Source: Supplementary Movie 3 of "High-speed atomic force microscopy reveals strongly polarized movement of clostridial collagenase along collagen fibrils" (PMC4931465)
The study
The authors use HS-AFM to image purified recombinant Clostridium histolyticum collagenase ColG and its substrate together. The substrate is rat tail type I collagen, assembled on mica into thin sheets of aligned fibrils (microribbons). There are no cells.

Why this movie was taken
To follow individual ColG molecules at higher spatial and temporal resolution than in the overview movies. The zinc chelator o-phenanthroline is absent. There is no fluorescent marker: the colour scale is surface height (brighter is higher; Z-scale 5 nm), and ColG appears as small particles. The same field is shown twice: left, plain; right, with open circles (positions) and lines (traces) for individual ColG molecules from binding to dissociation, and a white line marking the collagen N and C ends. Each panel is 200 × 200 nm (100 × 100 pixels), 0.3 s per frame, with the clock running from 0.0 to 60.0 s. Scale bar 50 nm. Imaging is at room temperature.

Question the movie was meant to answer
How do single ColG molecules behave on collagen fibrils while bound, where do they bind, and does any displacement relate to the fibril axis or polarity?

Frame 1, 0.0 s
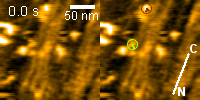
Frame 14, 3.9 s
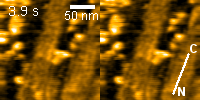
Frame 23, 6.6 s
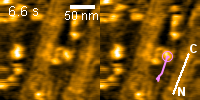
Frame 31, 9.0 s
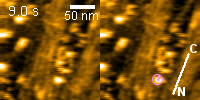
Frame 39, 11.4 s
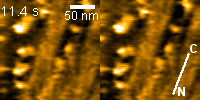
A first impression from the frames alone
ColG-like particles keep returning to left-margin sites about one collagen D-period apart. Seen: in the sampled frames, particles recur at about three places on this margin. The N-ward site is occupied at 11.4 s and in most sampled frames from 34 to 60 s. The middle site is occupied at 22.2, 46.2, 48.0, 53.7 and 58.2-60.0 s. The C-ward site is occupied at 15.9-17.1, 22.2, 34.2-35.1 and around 58-60 s. By eye the spacings are roughly 70 nm along the fibril axis. The middle site lies near the taller band's edge, and the N-ward site is roughly in transverse register with a repeatedly occupied spot on the ribbon. Known: type I collagen repeats every ~67 nm, alternating overlap and gap zones. Inference: ColG may be retained at one position in each D-period, perhaps where packing is looser or a band edge exposes helices. The notes treat the N-ward site as a single defect; a periodic set would be a different explanation.

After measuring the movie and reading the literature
Enzyme hot spots match collagen bands on one edge
On one edge of one collagen ribbon, a collagen-cutting enzyme kept returning to two places about two collagen band-lengths apart, but the place between them was weak and the pattern was not shown on any of the other edges tested, so a rule of one landing site per band is not established.

The first reader saw ColG-like particles returning to three left-margin places about one D-period apart. The claim that this reflects the D-period did not pass its repeat tests: it appears on one margin of one ribbon, and on 0 of 4 edges or gaps in two other movies.

What is seen is narrower. Following the moving margin and subtracting collagen height, two places are revisited at many separate times: 23 tracks N-ward and 21 C-ward, out of 55 margin tracks lasting at least two frames. They lie 131 nm apart, close to two D-periods, and 44 of 55 tracks fall within 12 nm of the ribbon's band phase, against about 20 expected. The middle place is weak, 11 spread-out tracks, and absent if the margin is not followed.

Statistics are limited by the number of sites, not tracks. Randomly shifting whole sites gives p 0.03 for spacing and 0.006 for band alignment, but the sites were picked by eye. The mica control is flat for all tracks but not for those of three or more frames (R 0.27, p 0.018). A period scan barely separates D from 2D.

The gap between ribbons in this movie is flat (R 0.03, n=195). In Movie 5, also active enzyme, the right (n=342) and left (n=141) margins show no band preference. Assuming independent tracks, a 20% periodic fraction would be seen in 94% and 63% of trials, but longer-lived tracks give far less power, and block resampling leaves -0.22 to 0.16. So a strong rule is unlikely, a moderate one is open. Zinc-depleted ColG in Movie 4 shows no significant alignment (p 0.28 and 0.40).

I had favoured steps or fibril ends as the cause, from margin bulges in low-percentile maps. In particle-free frames no bulge remains at the C-ward site, and the N-ward site is almost never free, so it cannot be tested. I withdraw that as the leading cause. The safest reading is local retention at two sites, cause unknown.

The source paper already reports edge binding, preference for disordered fibrils and repeated engagement on one fibril. Its full text and Figs 1-5 and Supplementary Figs 3-4 contain no D-phase plot; Supplementary Fig. 3 shows unlabelled blobs beside the margin of a similar field. Under-twisted collagen is a known preference of the binding domains. What would be new is only the band register on this margin, about 14% likely to be a true periodic preference; it needs more ribbons.

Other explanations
1. D-periodic retention at the N-side edge of each overlap (about 17%). For: 44 of 55 margin tracks within 12 nm of band phase; site-shift p 0.006. Against: middle site weak and nearly flat; gap in the same movie flat, R 0.03 (n=195), with only p 0.065 and 0.094 for longer tracks and a phase 4.5-6.6 px off the central band; 0 of 4 edges/gaps elsewhere. Movie 5 power: under ideal independence a 20% periodic fraction would be detected in 94% of runs on the right and 63% on the left; for tracks >=2 frames only 47% and 26%. A site-block bootstrap of the right margin gives -0.22 to 0.16, so moderate preference is not excluded. The first of six right-margin time windows is positive (0.31, n=38), and the left margin for tracks >=2 frames is 0.24, p 0.30 (n=31).
2. Pure chance alignment of two sticky spots: included in the best explanation; three sites cannot separate it.
3. Margin steps or fibril ends as cause (about 15%). For: bulges in 10th-percentile maps. Against: not seen in particle-free frames at the C site; untestable at N.
4. Adhering non-ColG particles or imaging artefact (about 8%). For: one 38-frame track at N; mobile-poor globular particles occur without enzyme; the mica control departs from flat for >=3-frame tracks. Against: 23 and 21 separate tracks; base subtraction.

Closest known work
- PMC4931465 (source; opened, full text): nearest. Same data; edge binding and repeated engagement. Left as new: only the 2D-spaced pair of sites on one margin in band phase.
- PMC4356367 (opened at passages): ColG/ColH binding domains prefer under-twisted collagen and may scan the fibril; a possible basis, no ribbon map.
- PMC13284217 (opened at passages): ColH structure and N-ward trimming; suggests selective engagement of vulnerable sites; no D-period map.
- PMC10006499 (opened at passages): MMP-1 on fibrils by AFM with D-band length; the passages returned do not map enzyme sites.
- PMC7413481 (abstract only): opticin at a single gap-region site per D-period; same kind of binding, different protein.
- PMC2737631 (abstract only): decorin core modelled on d and e1 bands.

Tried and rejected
- Step/fibril-end explanation as the leading one: withdrawn after the particle-free test.
- Fixed margin strip and absolute threshold: replaced by a margin-following, base-subtracted measure.
- Naive track-level Rayleigh p: replaced by whole-site shifts.
- Period scan: R 0.49-0.51 at 32-35 px but 0.43 at 60 and 0.42 at 70, so these sites barely separate D from 2D.
- Harmonic fit of Movie 4 looked in phase on the left; the track test does not support it (p 0.28; >=3 frames p 0.14).
- Movie 5 at 33.5 px: flat, lowest p 0.076 on the left (n=141); refolded at 29.5 px with local phase: flat, p 0.76 there. The earlier statement that a 10-20% fraction would be hard to exclude was too loose; a check gives the power.
- Drift: on the right ribbon phase correlation jumped and was unreliable; whole-frame shifts along the vertical were <=0.5 px, but sideways shifts reached 6.4 px in the first window, partly ribbon change.

